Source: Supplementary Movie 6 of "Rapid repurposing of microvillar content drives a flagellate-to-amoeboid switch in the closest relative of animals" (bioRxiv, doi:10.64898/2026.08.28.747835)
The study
The authors work on the choanoflagellate Salpingoeca rosetta, a single-celled relative of animals. Its swimming form has one apical flagellum surrounded by a collar of microvilli. Earlier work showed that squeezing these cells into a thin space makes them switch to an amoeboid form. The authors ask how the cytoskeleton is organised in each form and what signal sets off the switch.

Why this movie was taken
It is part of the tests of calcium signalling. Unconfined cells are treated with ionomycin, a drug used to raise intracellular calcium. The cells express LifeAct-mCherry, a live marker of F-actin. Left panel: transmitted light. Right panel: LifeAct-mCherry epifluorescence of the same field, shown in inverted grey, so darker means more signal. The printed clock runs from 0 to 23 s over 24 frames, about 1 s apart. The moment of ionomycin addition is not stated for this movie; the dose is not stated either (the methods give 75 µM as optimal). Scale bar 5 µm.

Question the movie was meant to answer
Does ionomycin, without confinement, change the cell's shape and the distribution of its F-actin, and if so how and when?

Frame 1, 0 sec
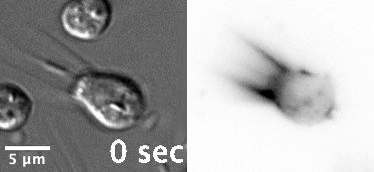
The central cell still has the polarised architecture of the flagellate, with an ovoid body about 9 µm long behind a collar of microvilli. In *S. rosetta*, one apical flagellum beats inside the collar and drives the flow that brings bacteria to it for engulfment, and the microvilli are filled with actin [PMC4012994].

LifeAct-mCherry reports that layout here: F-actin is concentrated in the collar, seen edge-on as two diverging flanks, and most strongly at its base, where the microvilli meet the apical pole. One flank is denser, perhaps because more microvilli overlap there or lie in focus. The body gives weak, diffuse signal with no continuous cortical rim; only a small patch beside the collar and another at the basal pole stand out. A dark rod between the flanks in transmitted light is either a stretch of flagellum in focus or a captured bacterium. The two rounded neighbours show no clear LifeAct signal, so they probably express little or none of it.

Ionomycin carries calcium across membranes, so it tests whether raised calcium can remodel actin and shape without squeezing. Calcium itself is not imaged. The cell has a smooth outline with no blebs, and nothing in the frame marks drug addition, so this is the flagellate starting state.

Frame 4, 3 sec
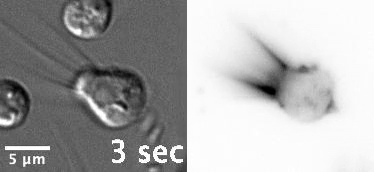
The cell keeps its flagellate architecture for these three seconds. F-actin remains concentrated in the two collar flanks and their base, and the body neither rounds up nor blebs. Between the flanks, transmitted light shows a long line without LifeAct signal that shifts from second to second; this is probably the flagellum, built on microtubules rather than actin.

The cortex beside the collar is more active. Its F-actin patch fades by 1 s, returns closer to the collar at 2 s, and by 3 s forms a short, lumpy row along the membrane, where the body edge also looks slightly rougher. No drug label has appeared, so this is most simply ordinary cortical turnover, perhaps small ruffles, although a slight shift in focus could look similar. The basal F-actin patch persists while its outline changes: it carries tiny spikes at 1 s and a single small point at 3 s, probably short actin-rich protrusions.

Particles that appear in transmitted light beside the basal pole lie detached from the body, so they are probably drifting bacteria or debris rather than part of the cell.

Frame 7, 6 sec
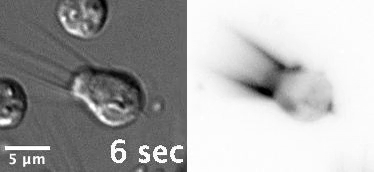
The cell is repeatedly building and dismantling F-actin in the cortex around the collar base, while the collar persists and the body neither rounds up nor blebs. The lumpy cortical row beside the thinner flank tightens into a dense streak by 4 s, nearly vanishes at 5 s, and returns at 6 s as a short ridge joined to the collar base. The collar flanks stay similarly sharp throughout, so focus drift is now less likely than real turnover, although a moving membrane fold could also contribute.

On the opposite side, a narrow F-actin line below the denser flank becomes a broader, more diffuse patch by 6 s, perhaps a small ruffle seen partly face-on. The basal patch persists.

Such rapid cycling probably reflects short-lived actin behind membrane ruffles, whereas microvillar bundles are more stable. Ruffle-like projections are known in *S. rosetta*, though far more often on colonial than on single cells [PMC6481868], and the collar base is also where engulfment machinery has been described. With no drug label yet, ordinary feeding or fluid uptake is the simplest setting for it.

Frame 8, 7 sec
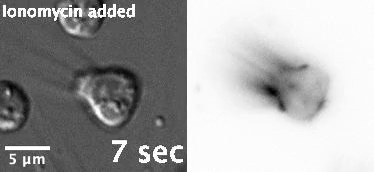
The "Ionomycin added" label first appears here, so 0–6 s serves as this cell's untreated baseline. The transmitted light dims at the same moment, so the dish was disturbed, and the exact delay since drug contact is unknown.

The cell still has its collar and neck and shows no blebs. Its body already looks shorter, about 8.4 µm against 9.6 µm a second earlier, and more triangular, but the microvilli also lose sharpness in both panels and a neighbour looks softer too. Adding drug probably jolted the medium, tilting the cell or moving it out of focus, so the blurred flanks, now resolved into several faint streaks, are not evidence of collar breakdown.

Cortical F-actin is nevertheless crisp in three places: the ridge beside the thinner flank, a dense streak replacing the diffuse patch below the other flank, and a basal patch elongated into a crescent. These could be an early calcium response, but a tilt would also turn patches edge-on, and similar structures came and went before the drug.

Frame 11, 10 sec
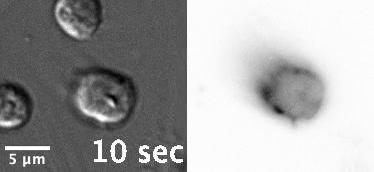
Within about three seconds of the ionomycin label, the cell is losing its flagellate outline and rounding up. The neck shortens at 8–9 s while the basal end draws into a point lined by F-actin, and by 10 s both have given way to a nearly round body with one shallow dent and no clear blebs. The unlabelled upper neighbour is also drawn out at 8–9 s, so flow or tilt from the addition may help make these points.

F-actin moves from collar to body. The collar flanks merge into a haze, and the share of LifeAct signal lying beyond the body on the apical side falls from about one third before the label to just over one fifth at 10 s, while signal in the body rises and the total hardly changes. The basal crescent fades and a fuller cortical rim appears, strongest below the former denser flank. A tiny LifeAct-positive spike remains near the vanished point, perhaps a short filopodium or a retraction remnant. The flagellum's line also fades from view.

Defocus alone would not move signal from collar to body, so microvillar shortening is likely, although turning the collar toward the viewer could mimic part of it. Raised calcium probably acts by loosening microvillar bundles and by myosin contraction; neither is imaged.

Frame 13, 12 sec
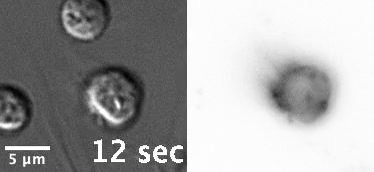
The cell appears to be starting to bleb, about four to five seconds after the ionomycin label. At 11 s its outline turns lumpy and a pale bulge pushes out near the site of the former basal point, beyond an F-actin arc that curves inside it. By 12 s the bulge is smooth and rounded, with only a weak F-actin edge. This is what blebs look like in other cells, where membrane separates from the cortex and internal pressure drives cytoplasm into the protrusion [PMC4632591]. A tilted or folded cortex could look similar.

The rest of the cortex is rearranging. An F-actin rim now runs around most of the body, including the free side that had almost none before the label, though slight defocus broadens it. On the former collar side it condenses into a crescent at 11 s, then becomes broader and weaker, while a new patch appears beside the bulge, perhaps cortical reassembly. Calcium-activated myosin is a plausible driver, but is not imaged.

Faint streaks within the thinning haze suggest some microvilli remain, so the collar is not entirely gone. The upper neighbour, drawn out earlier, is round again, as it was before the label, so it gives no clear sign of a response.

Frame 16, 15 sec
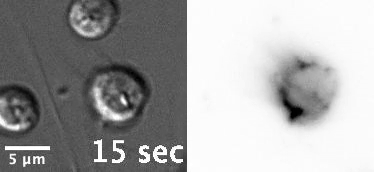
The cell is now breaking the symmetry of its cortex, about six to eight seconds after the ionomycin label. F-actin that ringed much of the body at 13 s condenses by 14 s into a streak below the former denser collar flank and a patch at a newly angular corner opposite. By 15 s the streak becomes a thick wedge near the remnant of the basal point, denser than any baseline cortical patch. It lies on the cell's flank, roughly at right angles to the collar axis, rather than under the old collar itself. At 13–14 s transmitted light shows a lumpy lobe at the basal end of this flank, and the outline is smooth again at 15 s.

The opposite cortex loses about half its edge signal between 14 and 15 s, and that side fills out from an angular to a rounded shape, with projected area about 8% larger. The corner patch is replaced by one closer to the collar.

A dense cortex contracting on one flank and pushing out the weaker side would explain this, with calcium probably activating myosin; local actin assembly could also build the wedge. Rotation is less convincing, because a bright intracellular body barely changes position, and edge sharpness is steady from 14 to 15 s. The collar haze fades further, supporting shortening, although some microvilli may be hidden.

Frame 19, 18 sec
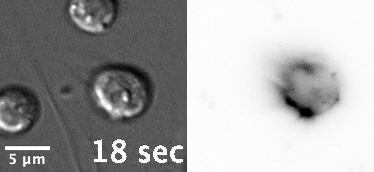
The cell is holding its new cortical asymmetry while remodelling it, nine to eleven seconds after the ionomycin label. The F-actin wedge thins at 16 s to an arc ending in a focus with two or three tiny spikes, thickens again at 17 s, and by 18 s resolves into a streak and a dense knot further round the cortex from the old collar. A small knob in transmitted light sits at this knot, so the actin is probably gathering into a short protrusion or fold; actin-rich spikes argue against a simple bleb there.

Beside it, the pale margin that extended past the wedge at 15 s is replaced by a thin F-actin rim, which straightens by 18 s. This fits a bleb regaining cortex and retracting, although a small tilt could contribute. The fuller outline opposite is already lost at 16 s, when projected area returns to about its 14 s value, so any expansion there lasted about a second. A second, weaker F-actin patch persists beside the former thinner flank, where patches also cycled before the drug.

Short, faint streaks on the hazy flank may be residual microvilli, but no distinct collar returns. The unlabelled upper neighbour becomes lumpy at 17–18 s, hinting that the response is not unique to this cell.

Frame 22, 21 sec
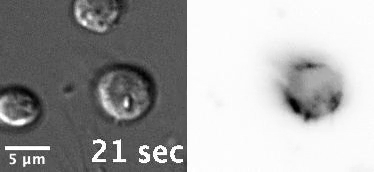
The cell keeps a patchy cortex while its outline becomes slightly rounder, 12–14 seconds after the ionomycin label. The F-actin wedge thickens into one continuous band at 19 s, splits at 20 s into a streak and a knot, and is smaller by 21 s, although it remains the densest F-actin in the cell. Meanwhile F-actin gathers elsewhere: an arc across the cortex sharpens into a dense streak on one shoulder at 20 s, then gives way to a thinner central one, and a new mottled patch appears by 21 s close to where the basal patch lay before the label. The smooth outline has no new bleb, so the patches are not deforming the cell much; sustained blebbing or crawling is not visible.

The knob is a protrusion rather than a fold: at 19 s a short actin-rich spike projects from the wedge's end, matched by a stub in transmitted light, and it shortens by 21 s. It could be a filopodium or a retraction fibre.

Patches relocating within a second suggest local assembly and disassembly, though slight tilting may contribute. The collar does not re-form.

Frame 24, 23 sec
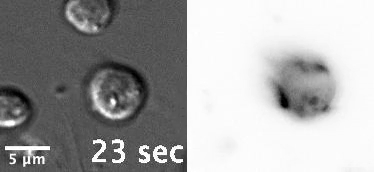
The cell stays rounded and still has no new bleb, but its cortex keeps redistributing F-actin 15–16 seconds after the ionomycin label. The band below the former denser collar flank contracts into a shorter, very dense patch by 23 s, while the neighbouring knot fades and its stub is lost. Across the cell, the arc splits into two patches, the denser one on the shoulder. A compact spot beside the band lasts only for 22 s, and a rounder one appears elsewhere at 23 s; these are probably small ruffles or endocytic cups seen face-on. A hair-thin process at the free side's margin at 22 s, perhaps a filopodium or retraction fibre, is also brief. The cortex therefore remains patchy although the outline is round.

Overall, rounding, apparent collar shortening and brief bulging follow drug addition within seconds, without confinement. The share of LifeAct signal beyond the body on the apical side has fallen from about a third before the label to about 13%, while the total has dropped by less than a tenth, so most of the collar's label has moved into the body and its cortex. That supports calcium as a trigger, probably through microvillar disassembly and actomyosin, but shows no sustained amoeboid crawling. The remaining haze still points along the old collar axis, so complete collar loss is unproven.

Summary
The flagellate's F-actin is mostly in its collar microvilli; before the ionomycin label (0–6 s) the body edge has no continuous cortical rim, only small patches beside the collar and at the basal pole. The body stays ovoid, while the patches beside the collar form and vanish within about a second. At 7 s the label appears and the cell looks shorter and less sharp, probably in part because the medium was disturbed. By 8–10 s the neck shortens, the basal end briefly draws to a point and the body rounds; the collar becomes a haze and F-actin rises in the body and around its cortex. At 11–12 s the outline is lumpy and a bulge like a bleb appears. At 14–15 s F-actin condenses into a wedge below the former denser collar flank, as the opposite edge loses F-actin and fills out for about a second. From 16 to 23 s the cell stays nearly round, with changing patches and short-lived spikes. Raised calcium probably loosens microvillar actin and increases cortical contractility, but neither calcium nor myosin was imaged.

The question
Partly. In this cell, shape and F-actin both change without deliberate confinement, beginning within 1–3 s of the ionomycin label. The 0 and 6 s frames show a stable flagellate baseline; 8–10 s show rounding; 12 s shows a round body with a cortical F-actin rim and only collar haze; 18 and 23 s show dense, uneven cortical patches. The share of LifeAct signal beyond the body on the apical side falls from about 32% to 22% at 10 s and 13% at 23 s, while total signal changes by less than a tenth. Collar loss and cortex formation therefore overlap in time, and defocus alone cannot explain the shift, though tilt could add to it and complete collar loss is unproven. Brief bulging is likely, but no sustained blebbing or crawling follows. In the companion clip of wild-type cells, blebs are seen roughly 10–30 s after ionomycin and most cells then become round, so these 16 s may miss later blebbing. One labelled cell without a vehicle control cannot separate calcium from the disturbance of addition.

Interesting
First, cortical F-actin beside the collar base cycles within about a second before the drug (2–6 s). It could be ruffling linked to prey capture or fluid uptake. I am confident that it cycles, but not why. Imaging with and without labelled bacteria, and with Arp2/3 inhibition, would test this.

Second, the cortex stays patchy after the body rounds (14–23 s). Its densest F-actin lies below the former denser flank, and a weaker patch lies beside the former thinner flank, close to where patches cycled before the drug. Actin-assembly sites flanking the collar base may outlast the collar, or collar actin may be reused there; the near-constant total signal fits reuse but does not prove it. I am moderately sure of the positions, less of their origin. Photoconvertible actin in the collar, volumetric imaging and an apical marker would distinguish these.

Third, a basal F-actin patch persists through the baseline, becomes a crescent at 7 s and lines the drawn-out point at 8–9 s, after which a small spike is left near the point. It may mark a basal adhesion or protrusion site that resists contraction. I am tentative, since tilt could contribute and the upper neighbour is drawn out at the same time, as flow would do. Following basal patches in many cells with a membrane marker, a myosin inhibitor and a mock addition would test it.

